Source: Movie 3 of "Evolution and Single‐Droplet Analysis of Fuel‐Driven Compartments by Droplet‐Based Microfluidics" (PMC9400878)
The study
A cell-free system, with no organism. The authors enclose a chemical reaction cycle in water-in-oil microfluidic droplets (about 33 pl) held still in a chip. The fuel EDC turns a peptide, Ac-F(RG)3D-OH, into a short-lived anhydride that can phase separate with the polyanion polystyrene sulfonate (pSS) into coacervate-based droplets; the anhydride hydrolyses back to the peptide.

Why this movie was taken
To follow every coacervate droplet in one container individually. Conditions: 10 mM peptide, 5 mM pSS, 200 mM MES, pH 5.3; the EDC dose for this movie is not stated. White/grey signal is the dye sulforhodamine B (0.1 µM), which shows the coacervates; confocal, probably a z-projection at each time. Cyan, orange and green circles are added software tracks, coloured by the three populations the authors assigned. Single panel, 251 frames; frame interval, clock and scale not given.

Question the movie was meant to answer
How do individual coacervate droplets move, interact and change in size and number over the reaction cycle?

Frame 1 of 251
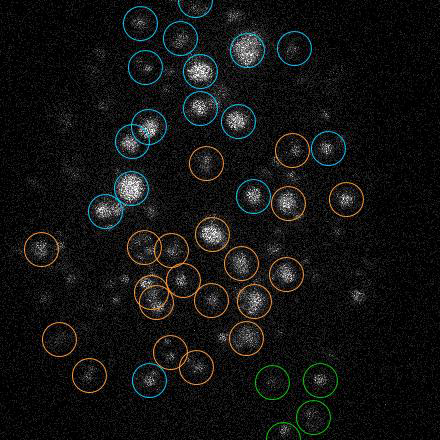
The container is a cell-free reactor, a water-in-oil droplet in which EDC drives peptide and polyanion into temporary compartments. EDC converts the peptide's C-terminal aspartate to an anhydride, removing two negative charges; the arginine-rich peptide goes from a net charge of about +1 to +3 and binds pSS strongly enough to demix as liquid coacervate. Water hydrolyses the anhydride, so the compartments should last only while fuel keeps activation ahead of deactivation. Tracking individual coacervates can separate growth by fusion from growth by uptake of material, and then follow how they are lost as fuel runs out.

Activation has already passed the phase-separation threshold: dozens of discrete coacervates concentrate sulforhodamine B above the dim surrounding solution. They are dispersed and unequal, a few broad and bright among many small, faint ones, as expected if nucleation was spread out in time or early fusion has begun, though one frame cannot distinguish these. Some faint ones may simply hold less dye in the light path. Overlapping neighbours may lie at different depths if this is a projection, so they need not be touching. The authors' three populations occupy largely separate regions, with only four members in the smallest; the equal-sized track circles do not measure coacervate size.

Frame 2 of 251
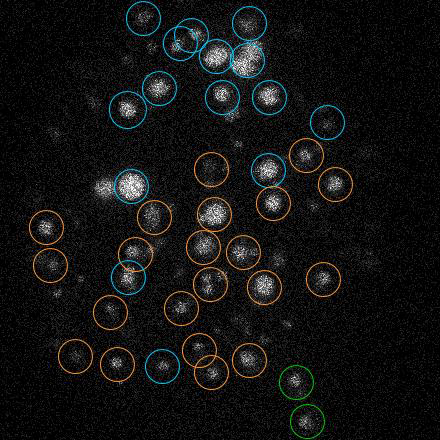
The coacervates are mobile liquid bodies that rearrange within a single interval, with no clear sign yet of net growth or dissolution. Many smaller ones have moved about as far as the gap to their neighbours, so individual matches are uncertain. The large, bright coacervate on the left has barely moved. Diffusion slows with size, which fits, but settling onto a surface could also hold it. Several neighbours in the upper half seem to share a direction, so internal flow may add to Brownian motion.

These movements create encounters. The other large coacervate, near the top, now shows two abutting bright lobes, possibly the start of fusion, though overlap in depth could look the same. The left-hand one has a close, still separate neighbour that has lost its circle while remaining bright. A lost track therefore does not mean dissolution, and the drop from four to two in the smallest population could reflect fusion, movement out of view or missed detection.

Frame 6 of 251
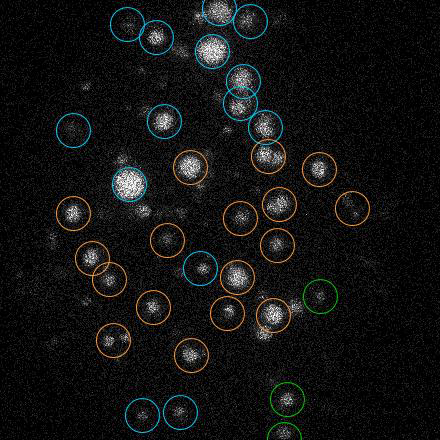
The coacervates are now growing by fusion, which shows that they remain liquid. The bright neighbour closed in on the large left-hand coacervate, touched it and vanished into it, leaving a single, slightly broader, rounded body. Its gain in size and the neighbour's loss make overlap in depth unlikely. Interfacial tension probably drove the rounding, within an interval or two.

A second merger probably happened near the top, where close coacervates gave way to an elongated body that then rounded up. Its partners now look different from my earlier guess: the abutting lobes seem to have separated first, and one then joined the other adjacent coacervate. Matches remain uncertain at this mobility.

Fusion moves peptide and pSS into fewer, larger bodies without needing new anhydride, so it says little about whether fuel is still rising or falling. Many small coacervates persist, and several close pairs remain unmerged. The smallest population rising again to three supports missed detections or movement in depth rather than dissolution.

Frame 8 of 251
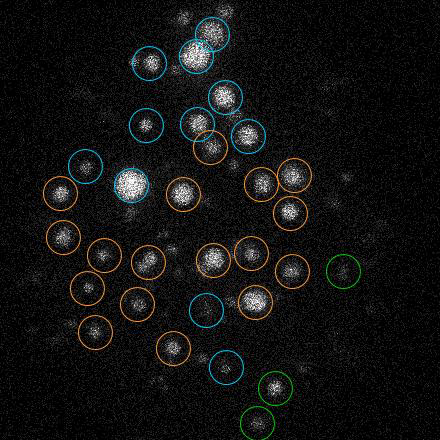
Coarsening by fusion continues, now with an intermediate shape caught in the lower centre. The bright coacervate there had a smaller neighbour against its lower side; the pair became one elongated body, then a single rounded, brighter one, all within two intervals. That sequence supports liquid contents relaxing under interfacial tension, and it resembles the earlier merger beside the large left-hand coacervate, although overlap in depth is not fully excluded. A third close neighbour of the pair moved away instead.

Proximity alone therefore does not ensure fusion. Near the top, two large coacervates have come edge to edge and stayed distinct over two frames; they may lie at different depths, or the film of solution between them may be slow to drain. A two-lobed body left of centre could be another merger starting.

The large left-hand coacervate still hardly moves while smaller ones shift around it. One small tracked coacervate has almost faded out, but dissolution and movement in depth cannot be separated here.

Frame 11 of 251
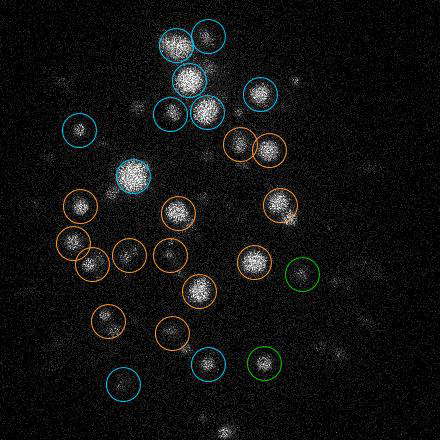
Fusion continues, probably collecting more peptide and pSS into fewer liquid bodies. In the upper middle, a bright coacervate met a neighbour at its lower left, became elongated, then formed one broader, brighter and nearly rounded body. A second merger is likely on the right, where an elongated body rounded up within one interval, though which neighbours joined is uncertain.

Contact still often fails. The two large coacervates near the top shifted around each other, touched again and are now apart, so their earlier edge-to-edge position was not the start of fusion. A small coacervate has stayed against the right-hand body for two frames. Near the bottom, an elongated shape resolved into two bodies before a single one remained, so elongation alone can mean overlap.

Tracks fell from 31 to 25, but that overstates the loss: one lower-left circle now spans two bodies, and a bright coacervate at the bottom has no circle. Fusion explains some of the decline; dissolution is not evident.

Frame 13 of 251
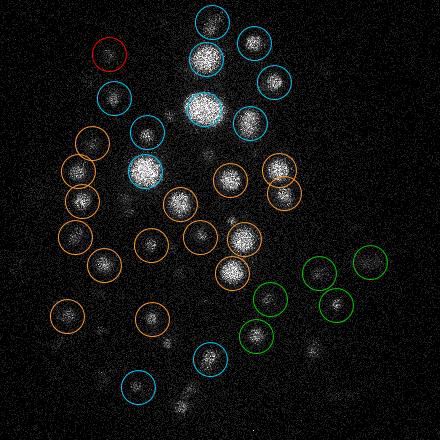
Fusion has now joined two of the largest coacervates, a bigger transfer of peptide and pSS than in most earlier mergers. In the upper middle, one bright body moved down against another, they overlapped, and a single body broader than either remained. It is still slightly wider than tall, perhaps because interfacial tension has not finished rounding it. The large partner above stayed separate, so its earlier failed contact did not prevent its neighbour from fusing elsewhere.

The small coacervate beside the right-hand body remains distinct after several frames, consistent with slow film drainage or different depths. In the centre, two bright bodies have come close without merging. The large left-hand coacervate shifted noticeably, which weakens the idea that it is firmly stuck to a surface.

Tracks rose from 25 to 32 despite fusion, including faint bodies on the right where unmarked signal already existed. Recovered detection explains this better than a burst of nucleation, and the earlier decline was probably mostly missed detection.

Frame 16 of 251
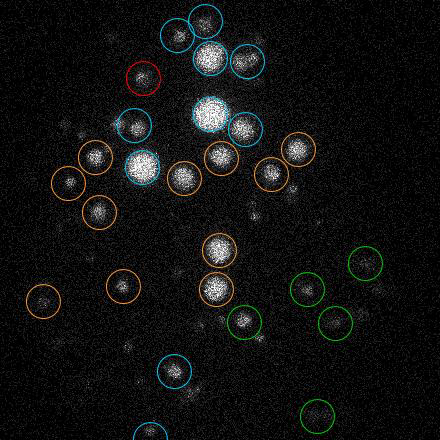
The coacervates now keep colliding more than they fuse: the large merged body has finished rounding under interfacial tension, but no new merger among the bright bodies is clear. A neighbour came against its lower right edge and was still separate afterward. The smaller coacervate on the right drew apart from its partner, closed in again and then left, so the slow film drainage I considered for that pair is now unlikely to have been leading to fusion. The central bright pair moves downward together without joining.

Mid-sized bodies above that pair moved the opposite way in the latest interval, which a uniform drift of the whole container cannot explain; Brownian motion or local circulation could.

Near the top, one track spans two lobes, either an encounter or overlap in depth. A tiny coacervate beside the upper central bright body is no longer seen; it may have been absorbed or moved out of view. The fall from 32 to 27 tracks leaves faint bodies unmarked, so it does not show fuel-driven dissolution.

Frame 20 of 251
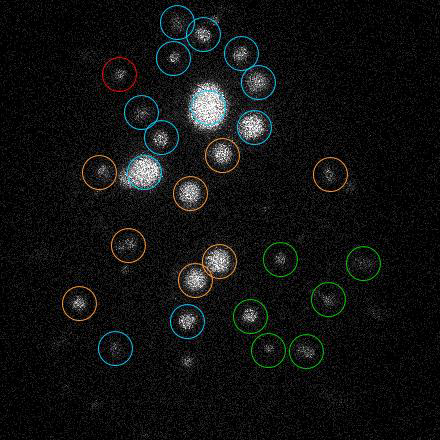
Fusion has now joined the two largest upper coacervates, concentrating still more peptide and pSS in one liquid body. The top one moved down, touched the body formed by the earlier merger, overlapped it and left a single outline larger than either. That outline is still taller than wide, so interfacial tension has probably not finished rounding it, though some overlap in depth could add to the elongation. The upper partner had met large neighbours before without fusing, so a failed contact does not make a coacervate permanently resistant; alignment in depth or film drainage may decide.

A second merger is likely just to the right, where two abutting bodies gave way to one with a tail, then a rounder, brighter one. The central pair remains distinct while turning around each other, and a small neighbour now abuts the large left-hand coacervate.

Track number is unchanged at 27 despite these mergers, so newly detected bodies offset the losses. Nothing here clearly shows fuel-driven dissolution.

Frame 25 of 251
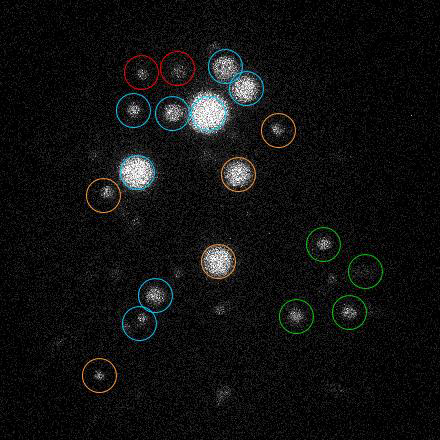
Fusion has now claimed pairs of mid-sized coacervates, and it supports the idea that joining, not rounding, is the slow step. The central pair, which had stayed close since about frame 13 without merging, overlapped and then became one larger, round body within about two intervals. Above it, two coacervates approached, touched, passed through an elongated form and rounded just as quickly. Waiting for alignment in depth or drainage of the film between them probably limits these mergers; once joined, the liquid relaxes fast under interfacial tension.

The largest upper body rounded within one interval, strengthening the reading that its elongation was unfinished fusion. To its upper right, a close pair probably merged too, and the product now abuts another bright coacervate without joining it.

Tracks fell from 27 to 19. Fusion explains part of this, but several faint bodies remain unmarked. The surviving large coacervates have not clearly shrunk or dimmed, so fuel-driven dissolution is still not evident.

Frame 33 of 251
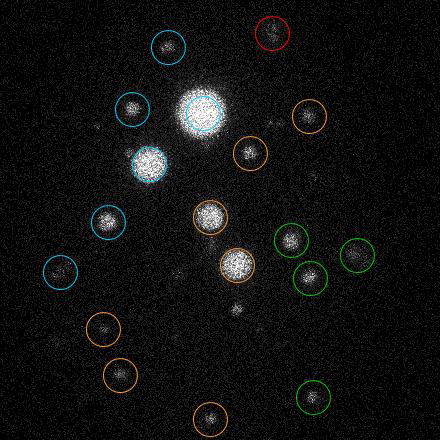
The largest coacervate has become the main sink for peptide and pSS, absorbing three neighbours almost together. Those on its left and right overlapped it as lobes within one frame, while the third stayed just above; two frames later all three were gone, leaving one upright, elongated body that rounded by the next frame. The close pair at upper right thus apparently joined this body rather than each other. Its final breadth roughly fits the combined volume of its partners, so growth need not involve fresh anhydride, though clipped brightness and blur make this approximate.

Coarsening then slows: no further merger among bright bodies is clear, probably because nearby partners are depleted. The large left-hand coacervate keeps its size, and the two bright central bodies have drawn close without fusing. Small ones still roam widely.

Tracks fall only from 19 to 18, as newly marked faint bodies offset these fusions. The surviving large bodies show no shrinkage, so deactivation does not yet visibly dominate.

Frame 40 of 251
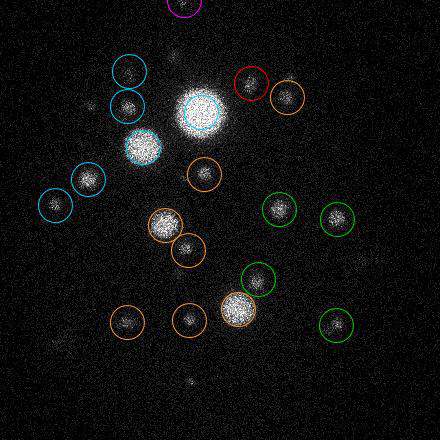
The system has entered a slow stretch of coarsening, with all four large coacervates surviving as separate, round bodies. The central pair did not fuse: its members swung past close range and moved apart, roughly doubling their separation. Two small coacervates came up beside the lower one; one slipped to its edge and is no longer seen, so it may have been absorbed, but it would add too little volume to show.

The largest body now hardly moves, although the central ones each travelled about a body-width or more. Diffusion falls only in inverse proportion to radius, and this one is less than twice as broad, so my earlier appeal to size is too weak here. It has probably settled against the container's boundary or in a calm part of the flow. The large left-hand body drifts slowly toward it, with a clear gap remaining.

Large bodies have not shrunk or dimmed, and the rise from 18 to 19 tracks is within detection error. Loss of anhydride is not yet visibly dissolving them.

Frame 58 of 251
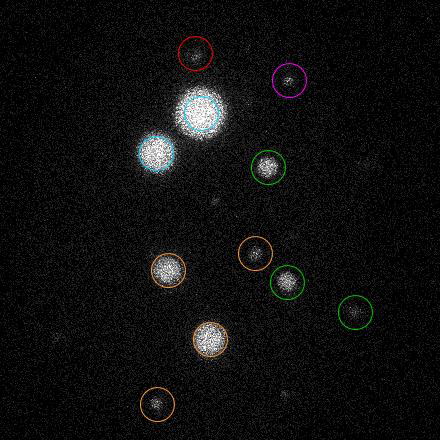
Fusion has resumed among smaller coacervates, feeding one of the large ones in steps. Two small bodies above the left-hand coacervate met at about frame 46 and became one brighter body, which then appeared as a lobe on that coacervate at frame 52; the lobe was gone by the next view, leaving a round body about 5 to 10% broader than before. To the right, two pairs of small to mid-sized coacervates did the same, one by frame 46 and one by frame 50, each passing through a double shape and rounding quickly. These mergers transfer peptide and pSS without needing new anhydride.

The left-hand coacervate has also edged closer to the nearly stationary largest one, but they remain apart. The central pair moved lower and nearer together without fusing.

Tracks fell steadily from 19 to 11, more than the clear mergers explain. Unseen absorption, movement out of view and missed faint bodies could contribute. Dye is probably also starting to return to solution: the solution between coacervates has brightened by about 5%, while the largest body dims by a few per cent at constant width. That could mean small coacervates are beginning to dissolve as anhydride declines, or only that the coacervates hold the dye less strongly.

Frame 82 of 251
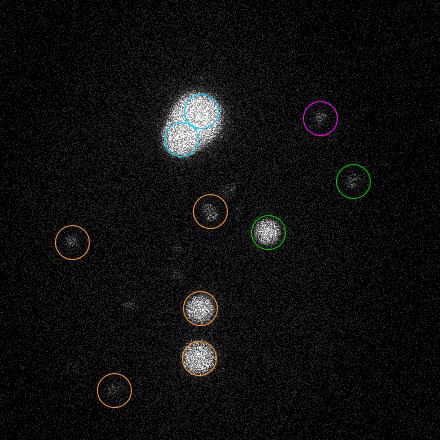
Fusion has now reached the two largest coacervates, pooling much of the visible peptide and pSS in one liquid body. The left-hand one hovered beside the nearly stationary largest one with a visible gap until about frame 79, lay edge to edge with it at 80 and 81, and joined by 82, so the approach was the slow part. The outline is still elongated but shows no deep neck, which favours a merger caught while interfacial tension rounds it over mere overlap in depth; two tracks remain on this one body.

Two mid-sized coacervates on the right also approached over several frames, touched at frame 75 and became one round body by 76, broader and brighter than either. Both mergers can redistribute existing material without fresh anhydride. The central pair has drawn close but stays separate.

Tracks fall only from 11 to 10. One small body drifted to the upper edge before disappearing, so it probably left the view rather than dissolved. The large coacervates kept their widths up to the merger, but the solution between them has brightened by a further 7% or so while they dimmed slightly. Dye is therefore passing back into solution, an early hint that the balance is tipping toward deactivation, although no large body has yet lost measurable size.

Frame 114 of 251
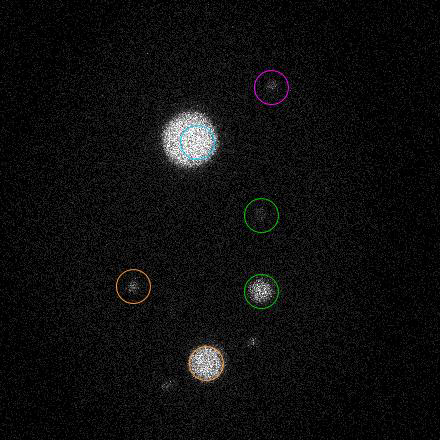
The system moves from coarsening to net loss of coacervate material. Two mergers finished first: the largest body relaxed from elongated to round, confirming fusion rather than overlap, and the long-separate central pair became one broader, brighter body, all by frame 87. Each product has, within about 6%, the volume its width predicts from its two partners, so these bodies grew by pooling material and not by detectable uptake.

No further merger of bright bodies followed, yet the three remaining ones fade. The mid-sized one on the right loses about 10% of its width and the most brightness, although nothing was seen to split off, and the largest narrows by about 4%. Meanwhile the solution around them brightens by about 20%. Bleaching would dim both, so dye is moving out of the coacervates. This fits anhydride hydrolysis outpacing activation by EDC: peptide regains its negative charges, binds pSS less strongly and returns to solution. The dye reports this only indirectly, because its own affinity for the coacervate may also be falling.

A small coacervate moved along the largest one's edge for several frames, then left unfused. Tracks fell from 10 to 6; two losses are mergers, while two faint bodies near the lower one are unmarked.

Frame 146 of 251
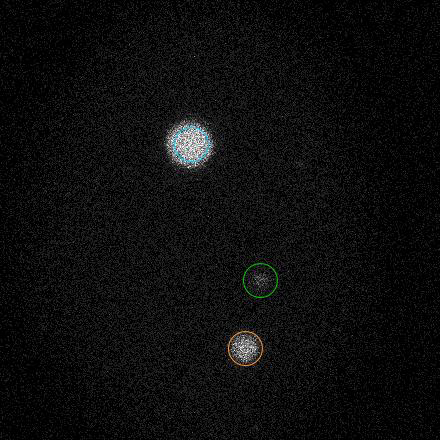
Net dissolution now dominates: all three main coacervates shrink steadily without any visible fusion or splitting, strengthening the reading at frame 114. The largest narrows by about 17%, which would mean roughly 40% less volume if it stays spherical. The lower one contracts and dims, while the mid-sized one fades step by step almost to background. The surrounding solution gains another 20% or so in dye signal over the same frames, so the dye is being released rather than bleached, and movement in depth is unlikely to make all three decline together.

Hydrolysis probably now removes anhydride faster than the remaining EDC restores it, so peptide loses its hold on pSS and both return to solution. Because the largest also shrinks, Ostwald ripening, the transfer of material from small droplets to large ones, cannot be the main cause.

Most small bodies disappear by frame 125, including one last seen against the lower coacervate, which may have been absorbed or dissolved; one near the top lasts until about 135. Small reserves probably make them vanish first. Tracks fall from 6 to 3, and this time real loss of compartments is the main explanation.

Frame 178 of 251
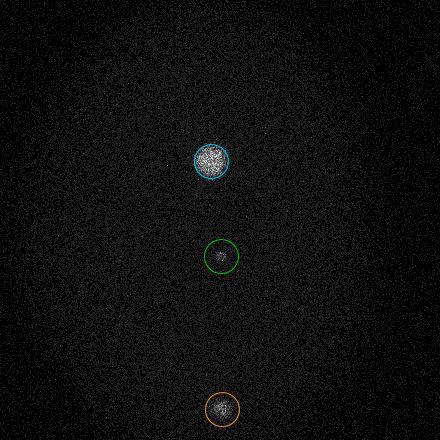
Net dissolution continues, but the three remaining coacervates shrink as intact, round bodies, without visible fusion or splitting. The largest narrows by about 35%, implying loss of roughly 70% of its volume if it stays spherical. Its edge retreats steadily, perhaps slowing slightly at the end, as expected if anhydride hydrolysis keeps returning peptide and pSS to solution; the solution brightens by about 17% meanwhile. Another container in this study shows its largest coacervates swelling and hollowing out as they dissolve; here the largest stays brightest at its centre, so no large vacuole forms. With a closely related peptide, coacervates must exceed a threshold size to form vacuoles, and smaller ones simply shrink (PMC13485242). These bodies may be below that threshold, though noise and projection could hide small vacuoles.

The lower coacervate also contracts and dims while moving downward by about two body-widths. The mid-sized one approaches it by frame 151 and then leaves unfused. It briefly looks clearer before contracting to a faint spot, so its earlier near-disappearance, which I read as dissolution, probably included movement in depth. The largest has resumed drifting, weakening the idea that it is permanently settled. Three tracks persist: these compartments are losing material but have not yet disappeared.

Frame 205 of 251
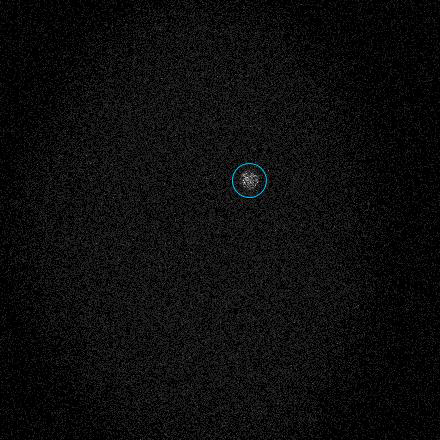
Dissolution has run nearly to completion, leaving one visible coacervate, which is itself collapsing. The largest narrows steadily by nearly half, implying loss of roughly 80% or more of its remaining volume if it stays spherical, with no clear slowing of its edge. That weakens my suggestion that its retreat was easing and fits anhydride hydrolysis continuing to return peptide and pSS to solution. Its dimming may reflect a thinner body or weaker dye uptake. The solution brightens by only about 3% more, as expected when little dye is left in coacervates to release.

The mid-sized coacervate loses its track by frame 183 but persists as a shrinking spot until about 196, so detection failed before it vanished; dissolution is its likely fate. The lower one contracts and fades to a small spot, but it then leaves the field: at 198 and 199 the field's lower edge cuts through it, and a trace at that edge at 203 may be the same body. Its final dissolution is therefore not seen. Neither meets another body, so fusion does not explain these losses. The largest outlasts the mid-sized one, probably because earlier mergers gave it the greatest reserve, and it now drifts more freely.

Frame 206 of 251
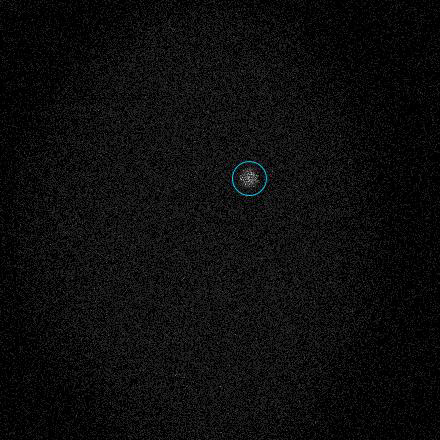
The last coacervate did not visibly change over this single interval: it stays round, about as broad and bright as before, and shifts by only about a tenth of its width. This does not show that dissolution has paused. At its recent average pace, it would narrow by only about 3% per interval, which its grainy edge would hide, so anhydride hydrolysis could still be returning peptide and pSS to solution.

No other coacervate stands out from the diffuse dye signal in the surrounding solution. The mid-sized one has not reappeared, which modestly supports its dissolution; the lower one was last seen leaving the field, so its absence says little, and very small or faint remnants would be lost in the noise. Nor is there any sign of new nucleation, as expected if too little EDC remains to rebuild the anhydride pool.

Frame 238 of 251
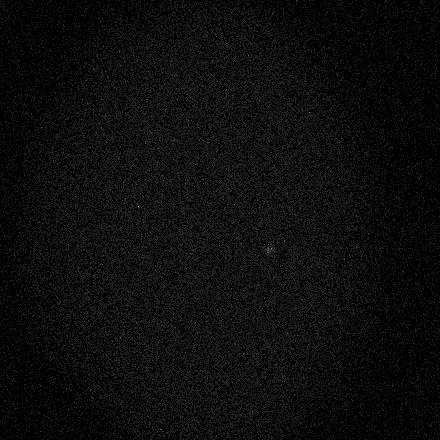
The last tracked coacervate is dissolving to the edge of detection. Its bright core shrinks and fades over successive views until about frame 227, without splitting or meeting a visible neighbour. Signal from the surrounding solution stays the same, so bleaching or a general loss of focus is unlikely to be the main cause. Continued anhydride hydrolysis fits: too little remains to hold peptide and pSS together, and both return to solution along with the dye.

The track ends after frame 229, but the coacervate does not. The same small spot can be followed in every frame as it moves downward over frames 229 to 235, and by 238 it hovers at its new place. Its moves rise from about 2% to about 10% of the original large body's width per interval, and that is too sudden for slow shrinkage alone, since diffusion increases only in inverse proportion to radius. It has probably come loose from the container's boundary or entered a stretch of internal flow. It shows little further fading once it has moved. Loss of the last track therefore precedes complete dissolution, and no regrowth is seen, consistent with little fuel remaining.

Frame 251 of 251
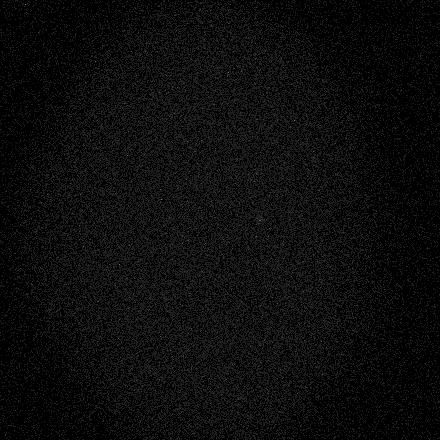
The container ends close to where the cycle started, with peptide and pSS apparently almost all back in one solution, but complete dissolution is not captured. A faint spot persists to the last frame, flickering in brightness but weaker over the last few frames, with no regrowth or new coacervates. It is now so small that blur probably sets its apparent width, so brightness is the better guide to what remains, and noise makes even that rough. Anhydride hydrolysis has probably nearly emptied the activated pool, and the dye signal of the solution no longer rises.

The spot stays within a small area until about frame 250, then appears farther up by 251. The step is no larger than those it made on its way down after frame 230, so this is most simply the same last coacervate still moving.

Across the movie, fusion first concentrated material into fewer bodies, then net dissolution removed them, generally smaller ones first. The large merged coacervate lasted longest of those that stayed in view, probably because of its reserve. Without a clock, neither phase can be given a rate.

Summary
In this cell-free reactor, EDC activates the peptide to an anhydride that demixes with pSS, and hydrolysis reverses this, so coacervates last only while activation keeps up. No clock is shown, so times are frames. Dozens of unequal coacervates already exist at frame 1; nucleation is not captured. Until about frame 33 they drift, collide and often separate unfused, but repeated fusion builds one dominant body in the upper part (mergers near frames 13, 20 and 28). Fusion then slows but continues: the two largest join by frame 82, and the central pair by 86. The dye signal of the solution between coacervates starts rising at about frames 40 to 58 and roughly doubles by 205, so dye is released from the coacervates rather than bleached. Slight narrowing is measurable by 114, and by 146 all three survivors are clearly losing material without splitting or forming large vacuoles, probably because hydrolysis now outpaces activation. The mid-sized coacervate fades out at about 196; the lower one, also nearly gone, leaves the field at about 199. The largest shrinks almost to the detection limit by about 227, loses its track after 229, and can be followed moving downward as a faint spot that persists to 251.

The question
Partly answered. Individual coacervates drift, large ones less on average but not strictly by size, and some neighbours move in opposite directions, so one uniform drift cannot explain the motion. They interact through close approach, failed contact and liquid fusion (best seen at frames 6–8, 18–20, 23–28, 45–53 and 74–86). Fusion makes them fewer and larger until about 86. Late merged bodies have the volume expected from their partners, and the largest bodies hold nearly constant width between mergers from about 30 to 80, so uptake adds little then. Net loss is clear from 146 and nearly complete by 251. Early track counts are unreliable because bright bodies lose circles, and small ones can move in depth. The movie does not show nucleation or early growth by uptake, reveal fuel or anhydride levels, or give physical rates.

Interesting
1. Each of the three main populations is reduced to one tracked survivor by frame 146, while two smaller groups, tracked near the top from frames 13 and 38, disappear without one. Coacervates may mostly fuse within local territories. Confidence is low, because populations may have been assigned from final lineages: members of the upper population seen low in the container at about frames 19 to 31 later appear to travel up and join its large left-hand body. Test: reconstruct all fusions blind to population and compare with randomised positions.

2. Contact often fails, yet merged bodies usually round within one or two frames. Film drainage or surface charge may limit joining, although depth mismatch could mimic contact. Confidence is moderate that joining is slow, low on why. Test: fast volumetric imaging across salt and peptide:pSS ratios.

3. The largest body narrows by about 17%, 35% and 43% over frames 114–146, 146–178 and 178–205. Its edge retreats slowest in the first interval and at a similar pace in the other two. Width squared falls closest to a straight line, though width alone fits almost as well, while a constant fractional loss fits worse. This resembles diffusion-limited dissolution, but confidence is low, since blur, display clipping and changing anhydride levels could contribute. Another container in this study forms vacuoles as it dissolves, and in related work only coacervates above a threshold size do so (PMC13485242), so the simple shrinkage here may reflect small size. Test: calibrated volumes at several initial sizes and EDC doses, with anhydride measured in parallel.

